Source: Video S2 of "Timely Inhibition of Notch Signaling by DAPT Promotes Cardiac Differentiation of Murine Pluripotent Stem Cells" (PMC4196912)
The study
The authors make induced pluripotent stem cells (iPSCs) from mouse embryonic fibroblasts carrying GFP under the Oct4 promoter, differentiate them as embryoid bodies, and test how ascorbic acid (AA) and DAPT, a γ-secretase inhibitor that blocks Notch signalling, given at different stages, affect differentiation towards heart muscle cells.

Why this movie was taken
It shows the group G4 culture, given AA for the first 4 days in suspension, then plated on gelatin and given AA (100 µM) plus DAPT (10 µM) from day 5. A companion movie shows the AA-only group (G3). This is a single greyscale transmitted-light view with relief-like contrast of an attached culture; no fluorescent marker is visible in it. The day of differentiation, frame interval, playback speed and scale are not stated, and no clock or scale bar is visible in the supplied frames.

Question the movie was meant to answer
Do cells in the treated culture show spontaneous movement and, if so, where in the field, how extensive is it, and does it have a regular pattern over time?

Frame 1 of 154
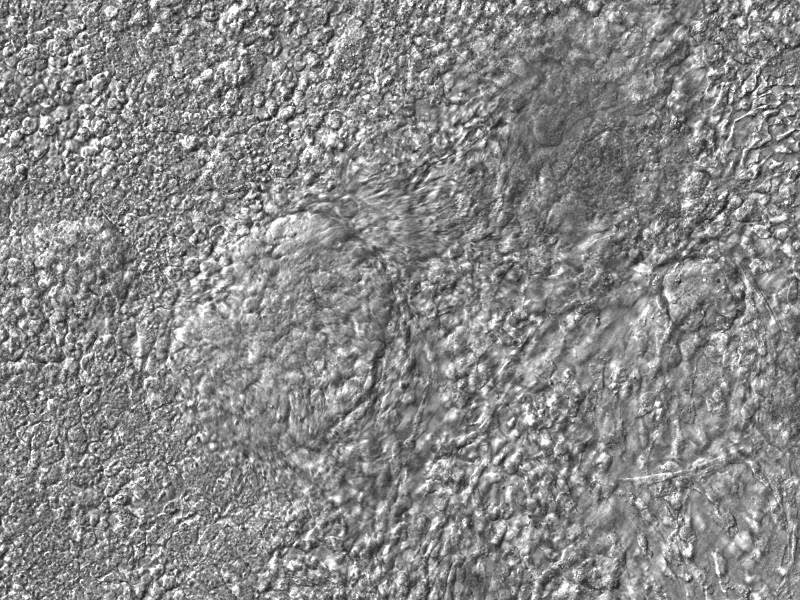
This culture is a mixed tissue grown out from iPSC embryoid bodies that attached to gelatin. In such outgrowths, some mesodermal cells can become cardiomyocytes while their neighbours take other fates. Immature cardiomyocytes typically fire spontaneously: each action potential admits calcium, which triggers further release from internal stores and shortens the sarcomeres. Gap junctions spread the signal, so a coupled patch beats as one and tugs passive neighbours along. In other stem-cell work, ascorbic acid favours cardiac differentiation, partly through collagen synthesis, and Notch has stage-dependent effects; DAPT stops γ-secretase from releasing Notch's active intracellular domain. The movie tests for the functional outcome: contraction, its extent and its rhythm.

The cells now form a crowded, uneven, multilayered sheet. A rounded mound with a creased margin near the centre is probably a compact aggregate or embryoid-body remnant. Small rounded cells pack the area to its left, while elongated cells and fibre-like strands lie to the right, consistent with mixed cell types. Texture is streaked beside the mound's upper right edge and along its lower part, which could be aligned cells or blur from tissue moving during exposure. One frame cannot separate these, and shape alone does not identify cardiomyocytes, so beating remains unproven.

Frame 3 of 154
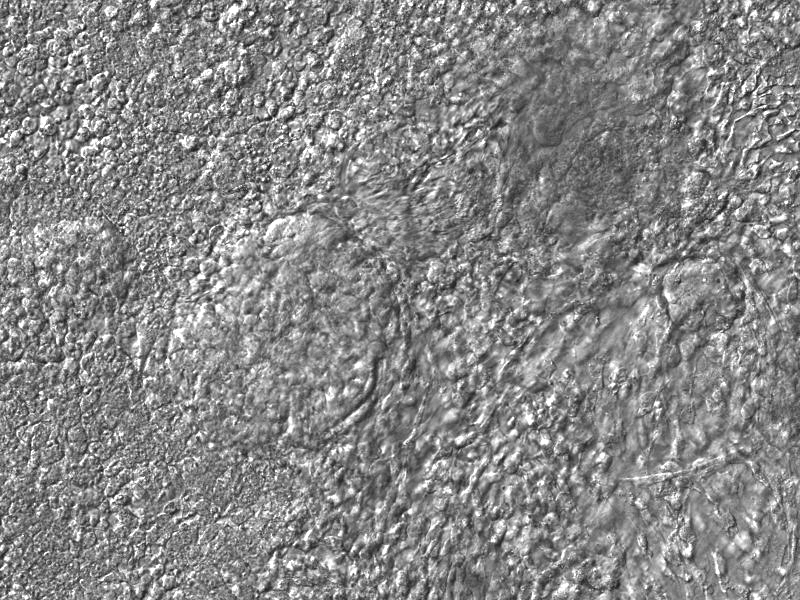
The mound and a broad area of tissue around it are deforming together, which points to force generated within the culture. Between the first frame and frames 2–3 the mound's interior, the cells above its upper edge and the sheet to its right and below all shift toward the mound's upper left side. The shift is largest inside the mound and fades with distance. The streaked lower part resolves into distinct cells, and the lower-right crease bows and moves inward. The rounded cells and smaller mound further left hold still and the long fibre far to the right hardly shifts, so stage drift or a whole-field focus change is unlikely. This favours motion blur over fixed alignment for much of the streaking in the first frame.

A coupled group of cardiomyocytes shortening or relaxing could do this, with the crease marking tissue folded between parts that move by different amounts. Which cells pull and which are dragged is not resolved, nor is the phase. One brief displacement does not show rhythm; a repeat along the same path would make cardiac beating much more likely.

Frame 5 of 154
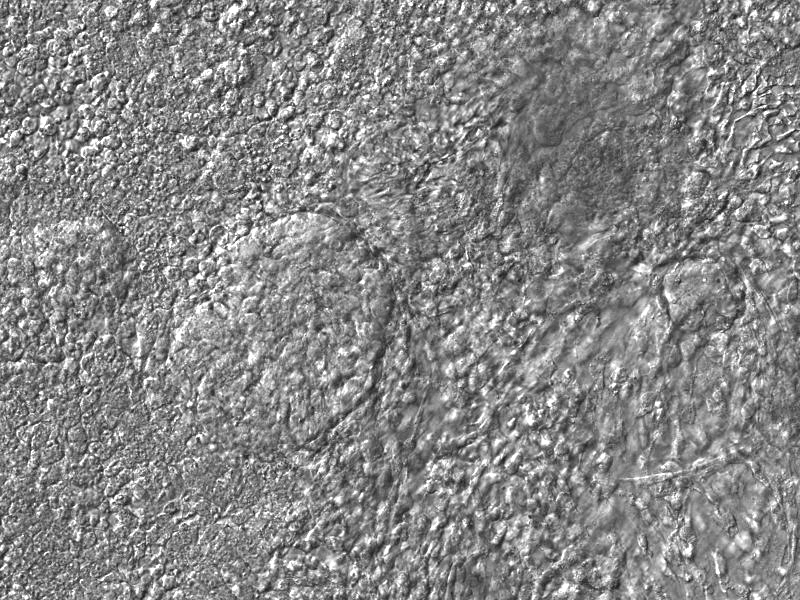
The mound and the tissue around it return together and come to rest. Between frames 3 and 4 the lower right crease changes from a smooth, bowed fold to a straighter, tighter cleft, while the right margin above it shifts outward and becomes better defined. Most of the displacement is gone by frame 4, and frame 5 is nearly still. The thin fibre just outside the crease moves back about half as far as the mound does, and cells well to the right move back by less, so the strain reaches beyond the mound and fades gradually. On the left it ends abruptly: the rounded cells there do not move.

A fast deformation that then slows would fit a calcium-triggered twitch, with the cells relaxing as calcium is pumped back into stores and stretched matrix recoils. The outward shift at the right margin, after the earlier inward move of the crease, makes recoil the likelier reading than further shortening. The gradual fall on one side suits cells dragged through a continuous sheet, or contractile cells spread through it; neither a full cycle nor a rhythm is established yet.

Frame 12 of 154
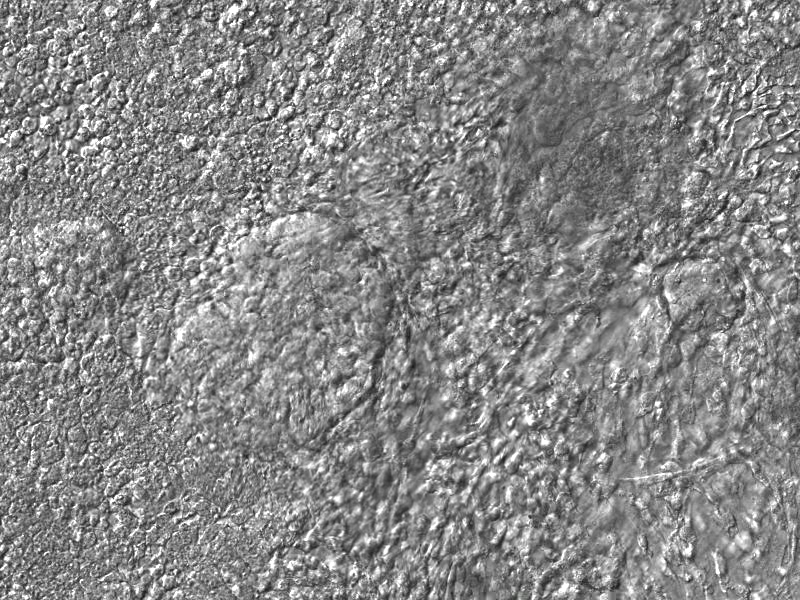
The tissue rests, then abruptly starts to move again, and the movement begins along the mound's upper margin. From frame 5 to 11 the mound, the straight lower-right cleft and the sheet around them hold almost still. At frame 12 the cells above the mound's upper edge have already shifted toward it by over a third of their frame 3 displacement, and the upper left margin moves inward to meet them. The mound's centre and lower part have gone only about a tenth of the way, and the cleft is just softening. The rounded cells farther left and the long fibre to the right stay put.

A quiet pause followed by rapid onset, in the same tissue as before, is what a spontaneously active cardiomyocyte patch would show: sarcomeres stay relaxed between action potentials, then a new calcium release shortens coupled cells together. The pause supports reading frames 4–5 as recoil to a resting shape. The early start along the upper margin could mean that excitation begins there and spreads, or that stronger or less tethered cells there move visibly first. Two episodes suggest recurrence, but not yet a regular rhythm, and contraction does not by itself prove cardiac identity.

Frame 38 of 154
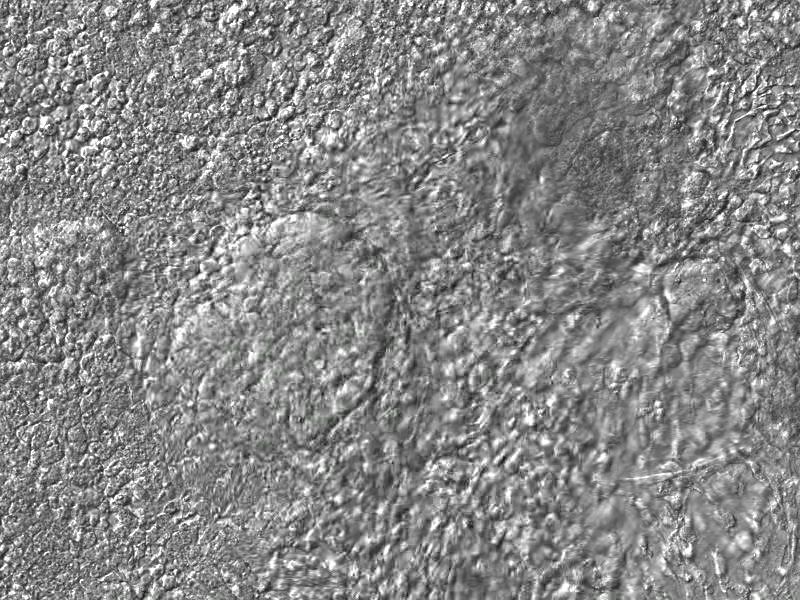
The tissue is now repeating the same brief movement at a fairly regular interval, the pattern expected of spontaneously beating cardiomyocytes. After the contraction at frames 13–14, others peak near 22 and 31, each about nine frames after the last; the gap from the first contraction was nearer eleven. At 30 the upper margin moves first, by 31 the lower margin is folded into a sharp, bowed crease, and by 32 most of that displacement has gone. The straighter cleft then holds almost still until 38. The path matches frames 3–5, strengthening the view that the bowed fold is the contracted shape and the straighter cleft the relaxed one.

A pacemaker-like cell group is probably triggering the whole patch, and the long rest lets calcium return to stores. At 38 the next beat again starts along the upper margin while the mound's centre is nearly still, so this order is a repeated feature. At each peak the sheet above, below and well to the right of the mound is drawn toward it, in all about a third of the field, while the rounded cells farther left stay put and the long fibre shifts only slightly. How much of that sheet contracts and how much is dragged remains uncertain.

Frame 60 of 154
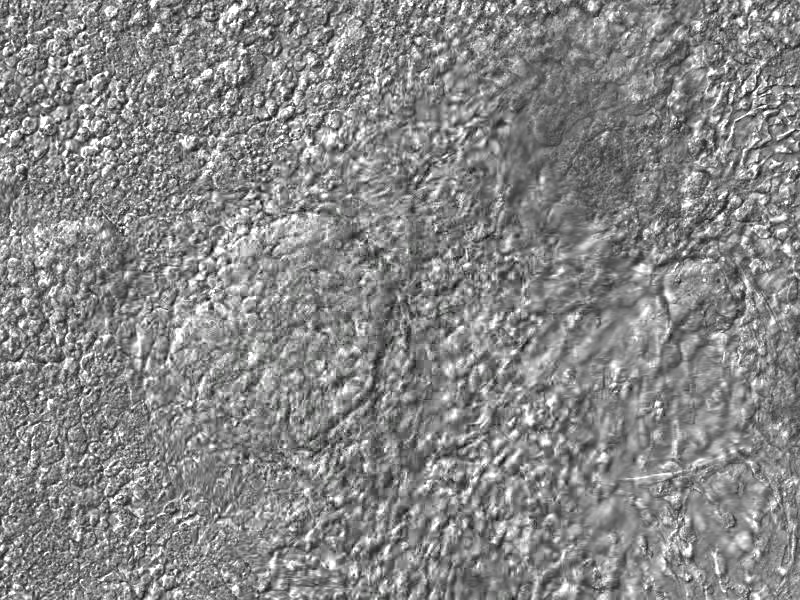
The patch is still beating along the same path, and its rhythm looks steady. Contractions come at frames 39–40, 48–49 and 58–59, about nine to nine and a half frames apart. After frame 51 the tissue lies nearly still with the straight cleft for about six frames. At 57 the upper margin begins to move, and by 58 the cleft bows into a sharp fold and the upper cap narrows. The tissue holds this shape through frame 59 and has largely recoiled by frame 60. One repeating beat with one repeating start strengthens the case for a dominant pacemaker-like cell group.

The abrupt shortening fits a coupled calcium release, and the brief hold and recoil fit calcium being cleared while stretched matrix pulls the tissue back. Smooth muscle usually contracts more slowly, but without a time scale that comparison is weak. The resting form matches earlier beats, so the attachments survive repeated loading. A smaller mound farther left stays quiet, and the movement ends sharply at the larger mound's left flank, but on the other side it still reaches well into the sheet to the right. This view alone cannot credit DAPT with the beating.

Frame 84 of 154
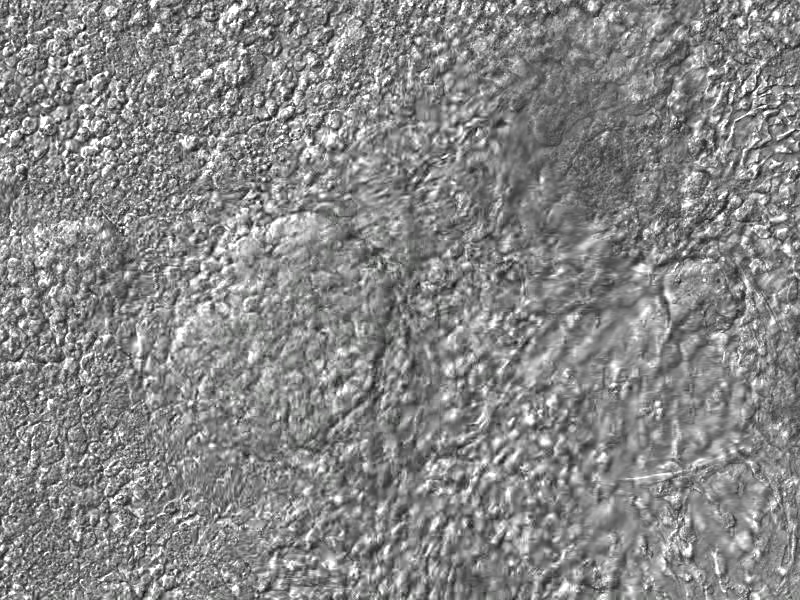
The patch keeps beating with no visible fatigue, so calcium cycling and the shortening machinery keep recovering between beats. It contracts at frames 66–67, with recoil through 68, then rests through 75. It begins to move in 76 and is clearly shortened in 77, with the cap pulled in and the lower-right fold sharpened. Most of the displacement is gone by 78, and the tissue holds its resting shape through 83. At 84 the cells along the upper margin lead again and the mound's interior blurs as the next beat starts. Shortening and recoil take about three frames, and rest takes most of the remainder.

The gap from the beat at 58–59 to that at 66–67 is a little over eight frames, and the next is nearly ten. I would therefore call the rhythm regular to within about a frame. Sampling could explain part of this, as could the natural variability of pacemaker-like cells; beat-to-beat variability is a measured property of human stem-cell-derived cardiomyocytes (PMC6773847).

Tissue above, below and well to the right of the mound is drawn toward it at each beat, dragged or coupled. The smaller left mound remains still and the distant fibre is barely pulled.

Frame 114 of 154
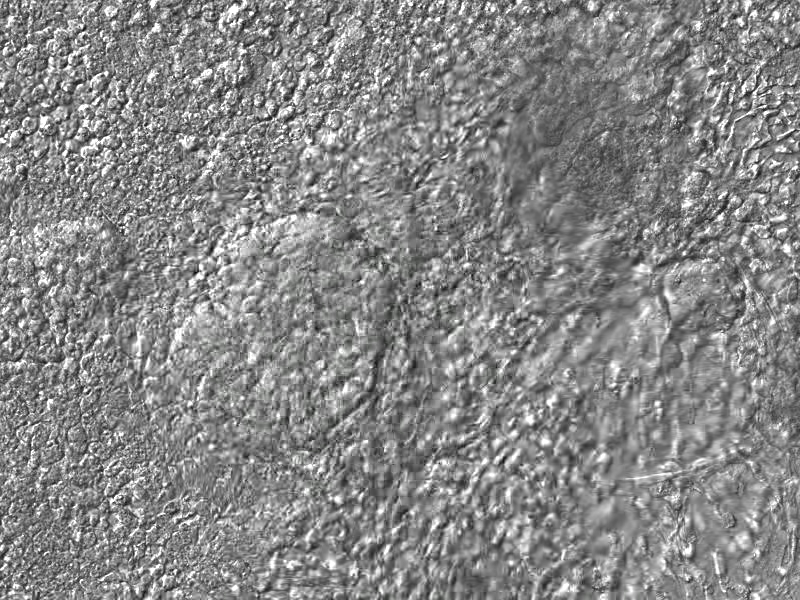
The patch is still beating along the same path, so its coupled contractile cells show no sign of failing or remodelling, but the spacing of its beats now varies more. Contractions come at frames 85–86, 94–95, 104–105 and 111–113. The first two gaps are about nine and ten frames, and the last only about seven and a half. The tissue has recoiled by frame 106 and lies quiet through 110. At 111 its interior smears and the cap narrows, at 112 the lower-right cleft is a sharp, bowed fold with the lower edge drawn up, at 113 it is partly recoiled, and by 114 most of this displacement has gone.

A pacemaker-like group firing with some jitter would do this; a long gap followed by a short one need not mean a lasting change of rate. Even the short cycle leaves about five frames of rest, roughly two-thirds of it. The held fold probably reflects calcium staying high briefly before reuptake, although coarse sampling limits that reading.

The resting shape returns. The left mound remains still, and the sheet to the right is still drawn in at each beat over the same breadth, so the active patch has neither visibly spread nor shrunk.

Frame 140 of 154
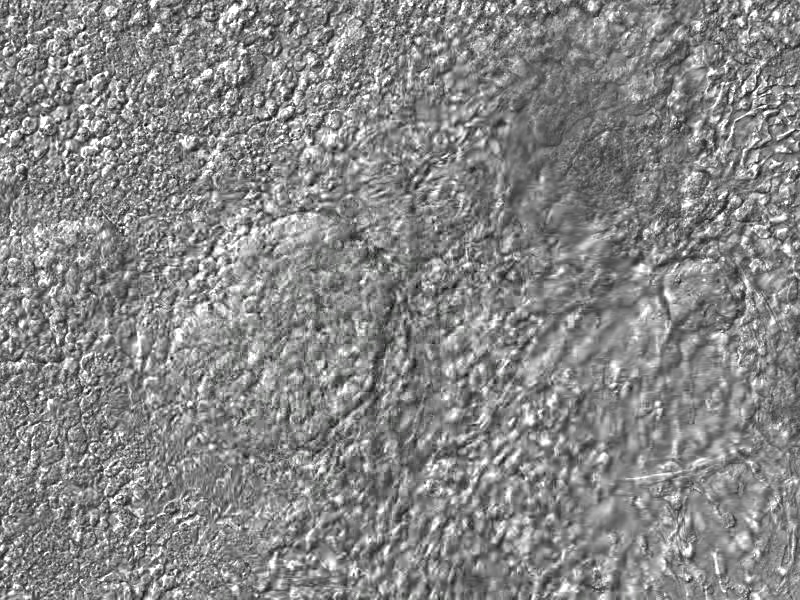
The patch is still driven by the same recurring contraction, and its working state has not measurably changed. Contractions come at frames 120–121, 128–129 and 137–138, eight to nine frames apart. The tissue lies quiet in frames 131–135. At 136 only the cells along the mound's upper margin have started to move, and by 137 the mound is strongly shortened, with the cap narrowed, the lower edge gathered and the cleft bowed into a fold. It stays shortened in 138, then recoils through 139 to nearly its resting form at 140. Fast onset and slower return fit rapid calcium release followed by reuptake and elastic recoil.

The spacing so far averages about nine frames, so these slightly shorter gaps look more like jitter or sampling than a lasting acceleration.

The sheet to the right of the mound shifts toward it with each shortening, less and less with distance, while the left mound stays still and the distant fibre hardly moves. One localized patch probably works as a coupled unit, with excitation perhaps entering at its upper margin. Dragged and contracting cells remain inseparable, and cardiac identity still needs markers or electrical recording.

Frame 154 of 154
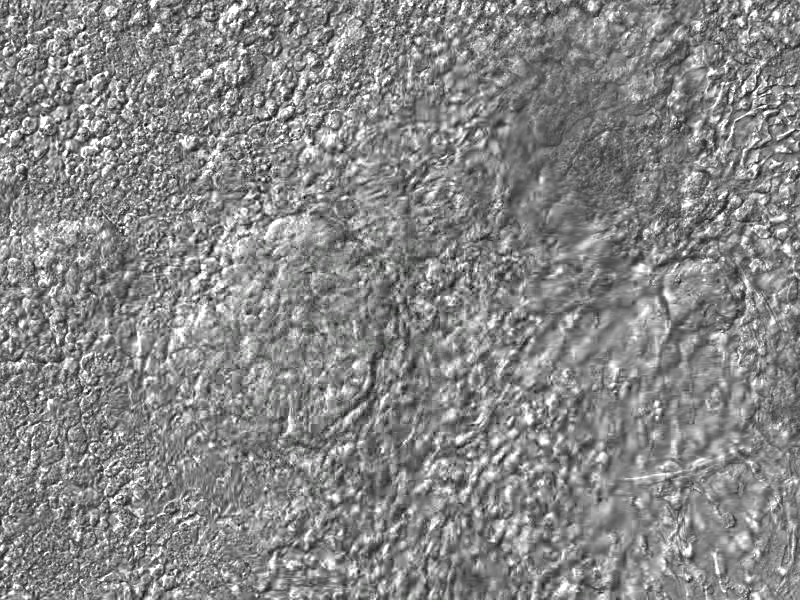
The movie ends with the patch in another contraction, so its pacemaker-like drive and calcium cycling persist to the last frame. The mound is shortened at 145–146, recoils through 147 and rests nearly still from 148 to 152. At 153 the upper margin has begun to move, and by 154 the cap has narrowed and the lower-right cleft has bowed again. A ridge on the lower edge stands up at 145–146, flattens during rest and returns at 154, so the same cells are probably bunched by each beat.

Contracted shapes at 137–138, 145–146 and 154 give a cycle of about eight frames, still within the earlier spread. Shortening takes one to two frames and recoil about two, as expected if calcium release outpaces reuptake and elastic return. Rest fills about two-thirds of this cycle.

Overall, this culture contains one rhythmically contracting patch whose movement reaches about a third of the field. It moves most in the mound, fades gradually through the sheet to the right, and stops sharply at the mound's left flank, where the smaller left mound stays still. Cardiomyocytes are the likeliest source, but DAPT's contribution requires comparison with the AA-only group across replicate cultures.

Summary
A mound of tissue in this iPSC outgrowth is the centre of a broad, self-paced contractile region. Probably a pacemaker-like group of cardiomyocytes fires spontaneously, calcium release shortens electrically coupled cells, and calcium reuptake and elastic recoil restore the resting shape. The movie shows only the mechanical result. At each beat the cap narrows, the lower-right cleft bows into a fold, and the sheet above, below and to the right is drawn toward the mound's upper left part. There are 18 contractions, near frames 2, 13, 22, 31, 40, 49, 58, 67, 77, 86, 94, 105, 112, 121, 129, 138, 146 and 154 (the last cut off by the end). Each shortened state lasts one to three frames and is followed by about five to eight of rest.

Intervals average about nine frames, mostly between eight and ten, with extremes of about seven and a half and eleven. The resting pattern returns after every beat, so the tissue neither fatigues nor remodels visibly. The smaller left mound stays still; the distant fibre is only slightly pulled.

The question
Yes: cells in this culture move spontaneously. Movement is strongest in the mound and just above it, and extends over about a third of the field, three to four times the mound's own area. It fades gradually to the right and stops abruptly at the mound's left flank. How much of the moving sheet contracts and how much is dragged cannot be told from displacement alone, and compression may hide the weakest motion at its edge. It is rhythmic throughout, with a beat-to-beat spread of about a tenth of the interval. The later intervals are slightly shorter (about 8.3 frames against 9.3 up to frame 105), but that difference is within the scatter. Without a time scale there is no beat rate. The companion AA-only movie also shows rhythmic beating, over a smaller share of its field, so beating as such does not need DAPT. One field per group, with unknown scale and frame interval, cannot show an effect on extent or rate, and cardiac identity needs markers.

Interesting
1. Many beats are caught starting along the mound's upper margin. At frames 12, 38, 57, 84, 119, 136 and 153, cells above the mound and at its upper left margin are already converging while its centre has hardly moved. Excitation may begin there and spread, or those cells may be stronger or less tethered. The order is well supported, the cause a guess. Fast calcium or voltage imaging would show where each beat starts.

2. The smaller left mound stays quiet while the larger one beats, and the movement ends sharply between them. The left tissue may lack cardiomyocytes, contain excitable cells uncoupled from the pacemaker, or be too firmly anchored to be dragged. The difference in motion is fairly certain, the cause unknown. Pacing the left mound while imaging calcium, then staining for cardiac troponin T and connexin 43, would separate these.

3. The mound folds repeatedly at the same lower-right cleft although tissue on both sides moves the same way, the inner side further. This could mark a compliant boundary between the strongly moving mound and a sheet that follows it, perhaps shaped by AA-supported collagen. AA promotes collagen synthesis, but how it favours cardiac differentiation is not settled and SMAD1 signalling is also implicated (PMC5726630). The repeated folding is clear, the collagen link is a guess. Traction-force mapping, collagen staining and blebbistatin, which should stop contraction while calcium transients continue, would help distinguish active from passive cells.

